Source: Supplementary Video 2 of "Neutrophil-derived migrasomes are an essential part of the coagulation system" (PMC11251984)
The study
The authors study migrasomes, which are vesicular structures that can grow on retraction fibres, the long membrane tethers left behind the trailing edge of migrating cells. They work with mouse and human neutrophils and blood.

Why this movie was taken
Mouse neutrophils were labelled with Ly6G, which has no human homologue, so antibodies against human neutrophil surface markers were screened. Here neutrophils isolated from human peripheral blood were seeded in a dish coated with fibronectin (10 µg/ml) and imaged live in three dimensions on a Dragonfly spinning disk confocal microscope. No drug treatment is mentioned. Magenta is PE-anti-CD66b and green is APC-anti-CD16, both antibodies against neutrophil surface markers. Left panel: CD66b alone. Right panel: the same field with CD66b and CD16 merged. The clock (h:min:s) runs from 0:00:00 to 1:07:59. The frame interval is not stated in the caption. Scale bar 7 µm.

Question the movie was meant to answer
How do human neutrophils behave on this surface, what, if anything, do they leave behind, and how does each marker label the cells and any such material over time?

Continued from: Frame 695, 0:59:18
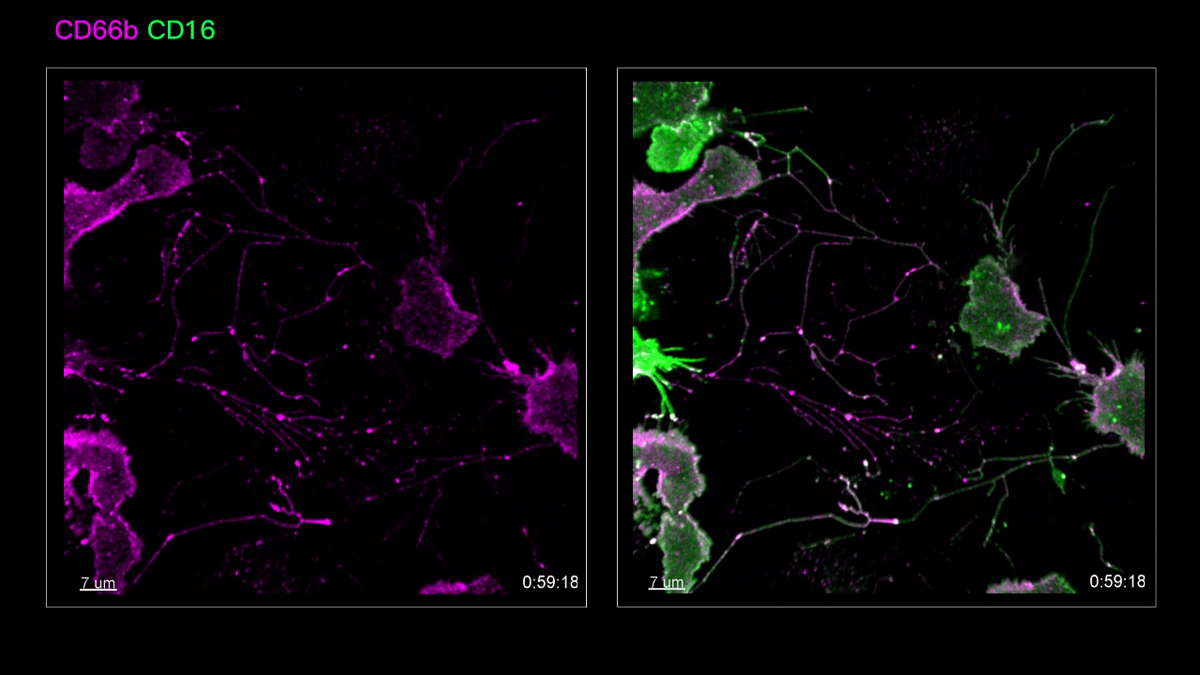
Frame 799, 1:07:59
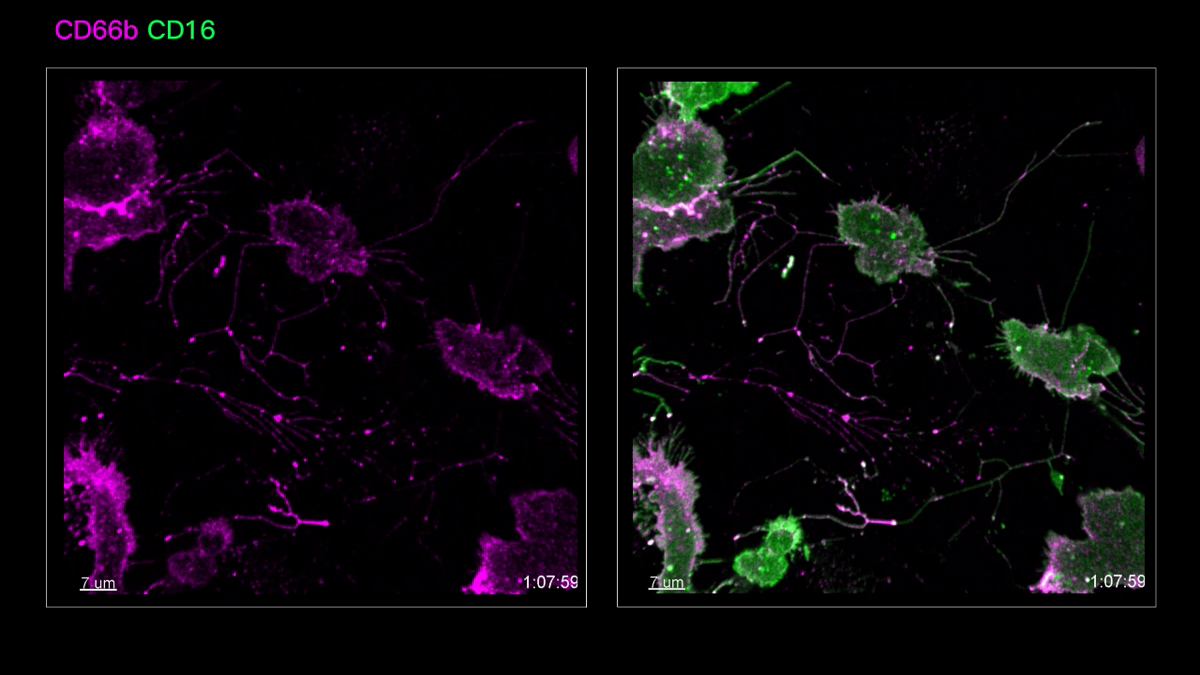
The neutrophils are still cycling between contraction and spreading, and the mid-field cell also reverses its polarity. By 1:00:42 it pushes a lobe back toward its old rear, and by 1:01:25 CD66b and a new fan of fibres mark its former front side. It narrows by 1:02:08, tightens by 1:03:38 into a knot bright for both markers, then respreads onto the older fibre network, ending about 26 µm from where it began the interval. CD66b disperses as it broadens, regathers at the tethered rear by 1:05:05, and loosens again.

A protrusion of the upper-left cell advances, then withdraws about 11 µm between 1:05:05 and 1:06:31, gathering CD66b and leaving a fresh fan. A failed front can therefore apparently leave retraction fibres too. The right-edge cell retreats, then a cell re-enters trailing fibres the other way; this could be a polarity reversal or another cell.

The left-edge CD16-bright cell disappears, and its CD16-rich fibres dwindle within minutes while nearby CD66b-rich fibres endure, so fibre lifetimes differ. A rod bright for both markers appears between fibres and lengthens to about 5 µm, possibly a settling fragment or a touching-down cell. The long fibre's side body persists without growing. The movie thus documents labelled fibres and candidate migrasomes, but no unambiguous migrasome growth.

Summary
Human neutrophils crawl on fibronectin by advancing a broad front and periodically contracting and freeing an adherent rear, which draws membrane out into retraction fibres. At 0:00:00 fibres and lacy, cell-free footprints are already present. By 0:08:12 the central and right-hand cells have CD66b-rich uropods and trailing fibres. Many cells repeatedly spread, shrink to tethered knots and respread; CD66b gathers during contraction and disperses on spreading. Some cells probably lift off partly and land again, as around 0:17 and 0:20.

Contact redirects two cells, which lie side by side at 0:24:20, peel apart at their rears by 0:29 and separate by about 0:33. Another cell crosses about 50 µm between 0:33 and 0:37, leaving a long CD16-rich fibre. By 0:45:28 a network of anchored fibres connects cell rears to ground they have left, and later cells crawl over it. At 1:07:59 cells are still migrating, and much of this network remains, although some fibres slackened, vanished or lost segments where cells crossed. Rear actomyosin contraction is the likely driver, but it was not imaged.

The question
The movie answers it partly. It clearly shows neutrophils migrating and leaving labelled fibres (0:08:12, 0:24:20, 0:45:28). Both antibodies label cell surfaces and fibres, but unequally: CD16 gives the more continuous early outline, while CD66b is more punctate on fibres and concentrates at contracting rears. The ratio varies between cells and along trails, and shifts toward CD66b with time.

Migrasome formation remains unresolved. The most migrasome-like object, a hollow CD16-rich body about 3 µm across on the long fibre from 0:33:40 to the end, probably did not form there: a matching body settled on bare fibronectin by 0:07:27, lay still for over 20 minutes and was swept up by the passing cell at 0:30–0:33. It never grows. Better candidates are the roughly 1 µm beads bright for CD66b at fibre tips and branch points, the places where migrasomes are known to form [PMC10397319]. They persist for 20 minutes or more, but no swelling sequence was seen, so they could also be adhesion sites.

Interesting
First, CD16 fades relative to CD66b throughout the field. On the kinked network and the right-hand cell's old fan, the CD16:CD66b ratio falls about threefold between roughly 0:30 and 1:07; an untouched early CD16-rich fibre shows a similar fall. Cell-free footprints and long-resident cell bodies lose CD16 too, so this is not peculiar to fibres. APC bleaching or antibody loss could explain it, and activated neutrophils are known to shed CD16 through ADAM17 [PMC4376770]. Some late arrivals are CD16-dim on entry, so bleaching within the field may not be the whole cause. Confidence is high for the shift, low for the cause. Swapping fluorophores, varying light exposure and inhibiting ADAM17 would test it.

Second, CD66b gathers reversibly at contracting rears (dispersing in the 1:02–1:08 respread), and when one cell reverses at about 1:01 it re-forms at the new rear. Folded membrane probably contributes, but CD66b-dominant caps suggest selective enrichment; flotillin membrane domains also accumulate in neutrophil uropods [PMC2671458]. Confidence is high for the pattern, moderate for enrichment. A membrane dye for ratio imaging, directly labelled Fab fragments to exclude antibody crosslinking, and myosin II inhibition would separate these.

Third, CD16-bright, CD66b-poor cells recur (0:00:00, 0:08:12, 0:49:11), and stand out from their neighbours even as CD16 fades. They may be less activated, since stimulation brings CD66b to the surface from specific granules [PMC6587075]; CD16-positive monocytes or NK cells are alternatives. Confidence is moderate for heterogeneity, low for identity. Lineage and activation markers, tracked from landing, would help.

